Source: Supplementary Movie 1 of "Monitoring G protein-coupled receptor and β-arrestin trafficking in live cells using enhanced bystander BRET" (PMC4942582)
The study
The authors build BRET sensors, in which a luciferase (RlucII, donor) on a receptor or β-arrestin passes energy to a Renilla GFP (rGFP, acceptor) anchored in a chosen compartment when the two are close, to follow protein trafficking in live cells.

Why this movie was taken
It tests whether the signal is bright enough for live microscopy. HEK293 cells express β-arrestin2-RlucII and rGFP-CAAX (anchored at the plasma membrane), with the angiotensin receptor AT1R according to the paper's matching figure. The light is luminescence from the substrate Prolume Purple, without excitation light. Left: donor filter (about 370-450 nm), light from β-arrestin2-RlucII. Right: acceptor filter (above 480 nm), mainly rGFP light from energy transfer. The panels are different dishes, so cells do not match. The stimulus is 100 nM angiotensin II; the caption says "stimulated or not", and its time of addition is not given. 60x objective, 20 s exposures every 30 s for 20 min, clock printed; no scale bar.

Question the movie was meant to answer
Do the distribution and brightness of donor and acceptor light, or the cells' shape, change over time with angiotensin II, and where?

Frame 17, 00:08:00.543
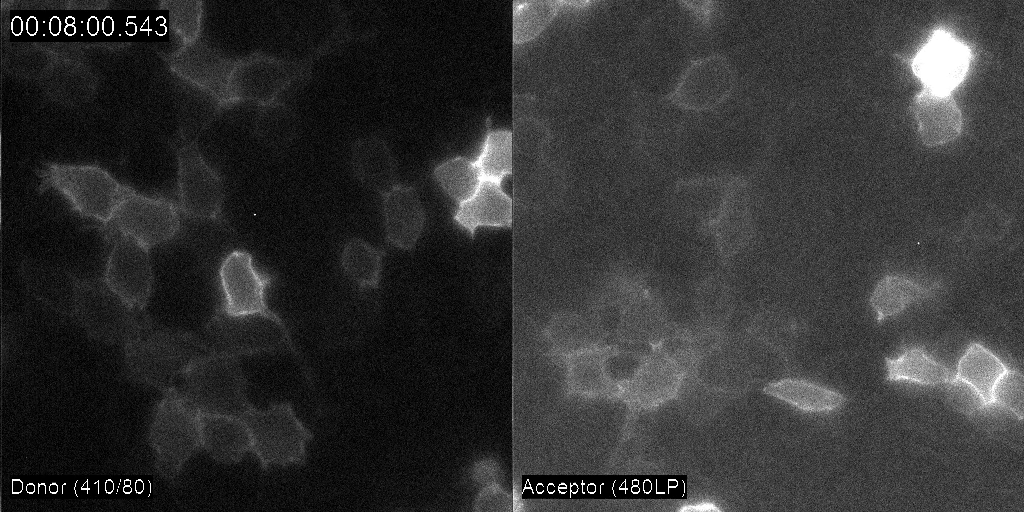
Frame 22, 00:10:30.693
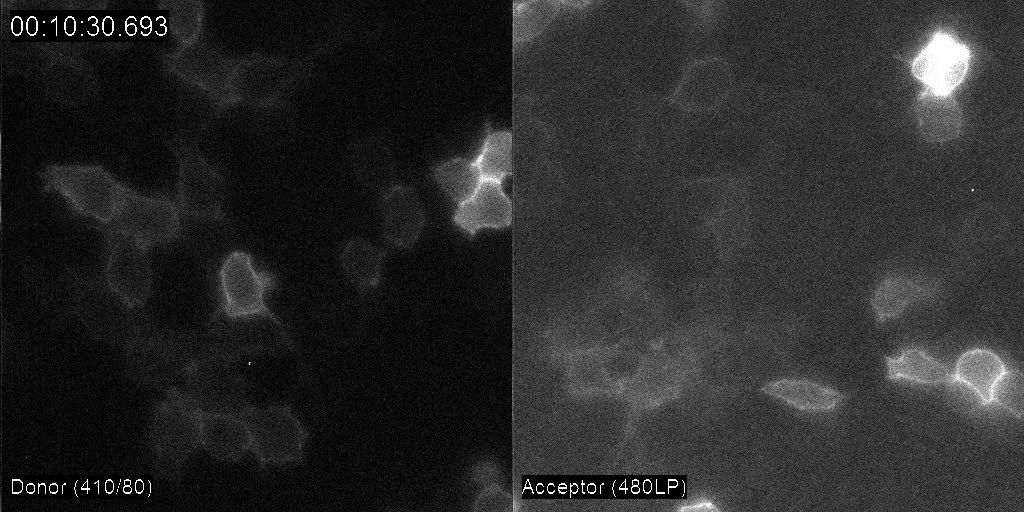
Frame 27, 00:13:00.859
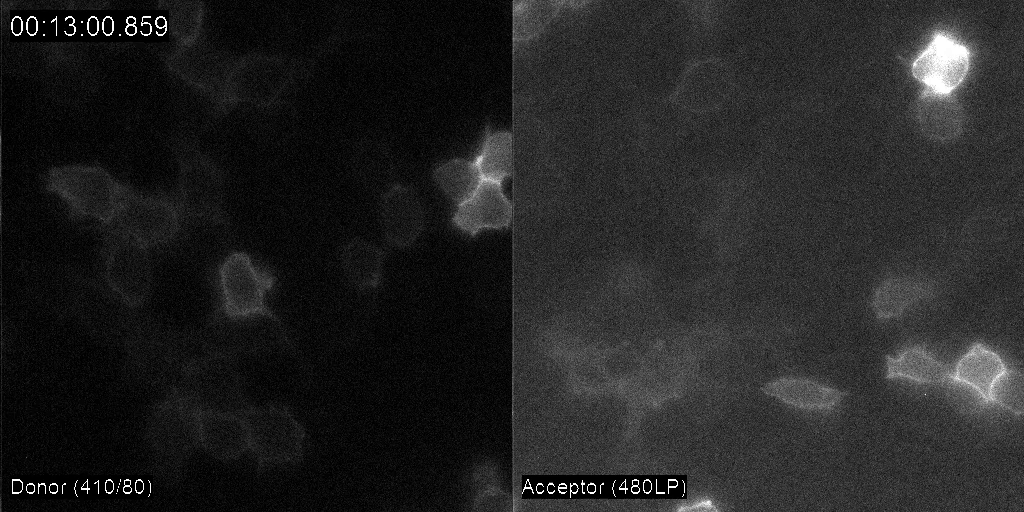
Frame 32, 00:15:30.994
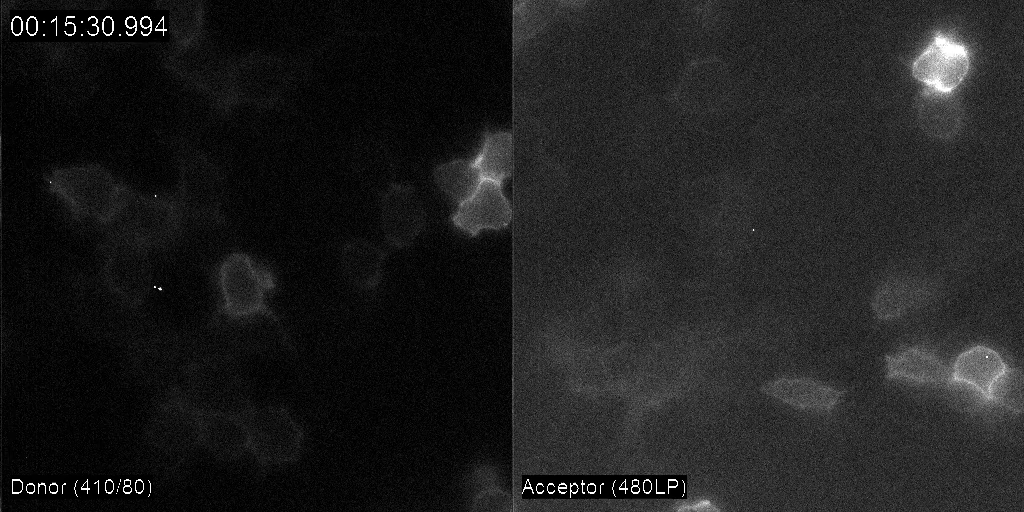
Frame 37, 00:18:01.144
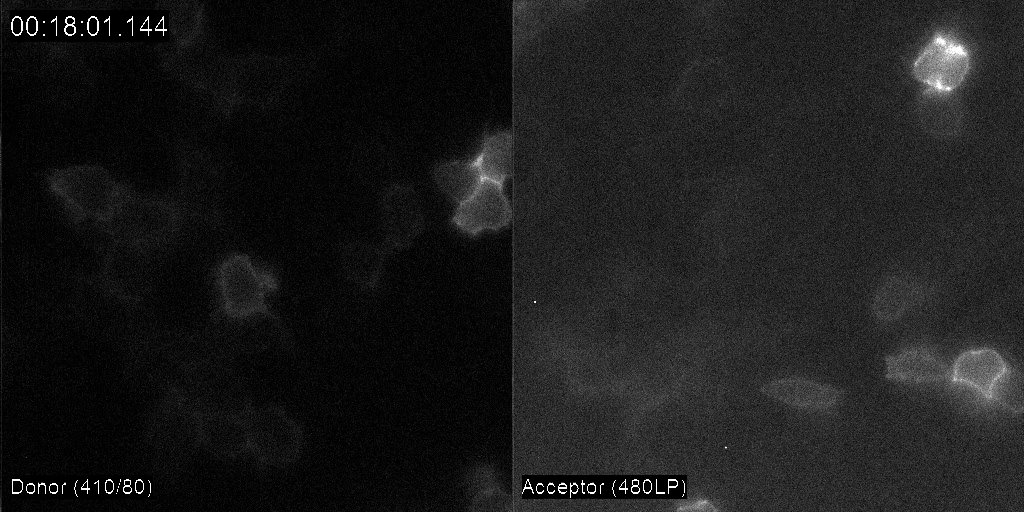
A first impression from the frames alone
One cell bulges outward three times at the same site, fast out and slow back. Seen: the smooth dome gains a point within 30 s (frames 14-15), again at frames 26-27, and a third time and farthest at frames 37-39. The first two bulges are drawn back over about four minutes while the lower corners stay fixed. Known: blebs advance fast and are withdrawn slowly by a new actomyosin cortex. Inference: one weakly attached cortical site is reused, with intervals near six minutes. A rhythm from three events in one cell is weak evidence, and AT1R's role is unproven.

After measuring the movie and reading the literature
One cell bulges three times at one spot
In the acceptor dish, one human kidney cell pushed out the same part of its free edge three times, about six minutes apart; each push took about a minute or less, and the first two were drawn back over roughly five minutes, perhaps as slow blebs.

The tests that would settle cause could not be run: there is no actin marker, no untreated movie and no second movie. What follows is one cell and three events.

The right-hand dish contains a cell whose free upper edge is a smooth dome after the main rise in light. Measured in a narrow band through the apex, that edge jumps outward between frames 14 and 15, over frames 25-27, and again between frames 37 and 38. The advances are 5 to 10 pixels against step noise near 1 pixel, and bands 15 to 25 pixels away do not jump. The first two bulges sink back almost linearly at about 1.5 pixels a minute, over close to five minutes; the third is still out at the end. The kymograph is a sawtooth. The patches are centred within about 3 pixels of each other, whatever the threshold, and drift is under half a pixel. A whole-field search found these as the only repeating outward events, and separate radial tracking recovered all three in one direction. In that tracking 1 of 6 cells with similar noise did this; 12 others were too noisy to judge. The observation is confirmed, with two corrections: the third event starts at frame 38, and the lower end of the cell moves up as it rounds.

The cause is less sure. Fast out and slow back, at an edge just turned flat or hollow in a rounding cell, suits a bleb, and in the last event a lobe lies outside a rim that stays bright. Against this, withdrawal is slower than the one to two minutes of common blebs, the second push is slow enough for a lamella, the first is a cone, and wide-field light cannot tell a bleb from a thin sheet under a round body. I put blebs at 55-60% and a ruffle at about a third.

Return to one place is seen; weak attachment and the receptor's role are untested. The outline already peaked there before the response, so shape may choose the site, and two intervals are no rhythm.

The paper mentions only shape change such as shrinking; Figure 4 and Supplementary Figure 9 show stills. The nearest paper opened reports contraction through this receptor in these cells and cites its blebbing. The cited 2010 study could not be opened. What remains is a well-measured single case of a probably known behaviour.

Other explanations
1) Actin-driven ruffle or lamellipodium under a rounded body (about 33-35%). For: wide-field light would show the same bright body rim with a dim lobe beyond it (frames 38-41); event 1 pointed; slow retraction; event 2 speed within lamella range. Against: events 1 and 3 move 5.3 and 8.1 px in one frame step (about 4-7 um/min, scale inferred, lower bound); smooth outline. Needs F-actin imaging. 2) Contraction pulses slackening the whole edge (about 5%). For: event 1 lifts the outline broadly. Against: bands 15-25 px away do not jump. 3) Hidden neighbour beneath (about 2%). Against: same place three times, lobe emerges from this edge. 4) Artefact: drift, light decay, display scaling, cosmic rays (under 1%). Against: checks and independent radial tracking (events at frames 14, 26, 37 at 246-258 degrees). 5) True rhythm: only two intervals, cannot be tested.

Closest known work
Nearest paper opened: PMC3821855, which reports AT1aR-driven contraction of HEK293 cells and cites Godin and Ferguson 2010 (Mol Pharmacol 77:903), AT1R membrane blebbing through RhoA, Rho kinase and MLCK. The 2010 paper itself was not found in the open library and not opened, so same-site repeats there cannot be excluded. Same: receptor, cell type, contraction. What is left as new: one cell with three bulges at one place and about 5 min retraction. PMC5454083 (opened): GnRH blebs, cycle 1-2 min. PMC9016622 (opened): thrombin blebs, expansion typically within 30 s, retraction about 2 min. PMC3443220 (opened): NK1R blebbing in HEK293. PMC3179504 (opened): substance P blebbing, general fast-out contractile-back cycle. PMC4632591 (opened): model of cyclic blebbing where a contracting bleb may start a second. PMC9037949 (opened): cortex gaps at bleb sites. PMC5532237 (abstract only): blebs favour concave edges. PMC3914813 (abstract only): repeated transient lamellipodia, supports the rival. PMC9337749, PMC6691095 (opened): searched words not found.

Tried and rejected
First crop missed the cell. Rejected: drift, threshold choice, general edge motion, cosmic rays (donor hit at frames 25-26 is at the one-frame streak). Radial tracking of 18 usable cells of 19 placed: 6 had 90th-percentile step of 3.5 px or less (target, its left neighbour, spindle cell, upper-right bright cell, central donor cell, left donor cell); the other 5 gave single hits in scattered directions or none. The spindle cell had several hits in scattered directions, the target also one extra hit at its left corner (frame 10). The tracker is noisy at corners, so single hits are not counted as events. The central donor cell has one lasting knob. Averaged dim frames before the response show a peaked apex but no time course. Literature searches for recurrent same-site blebs gave no direct match.

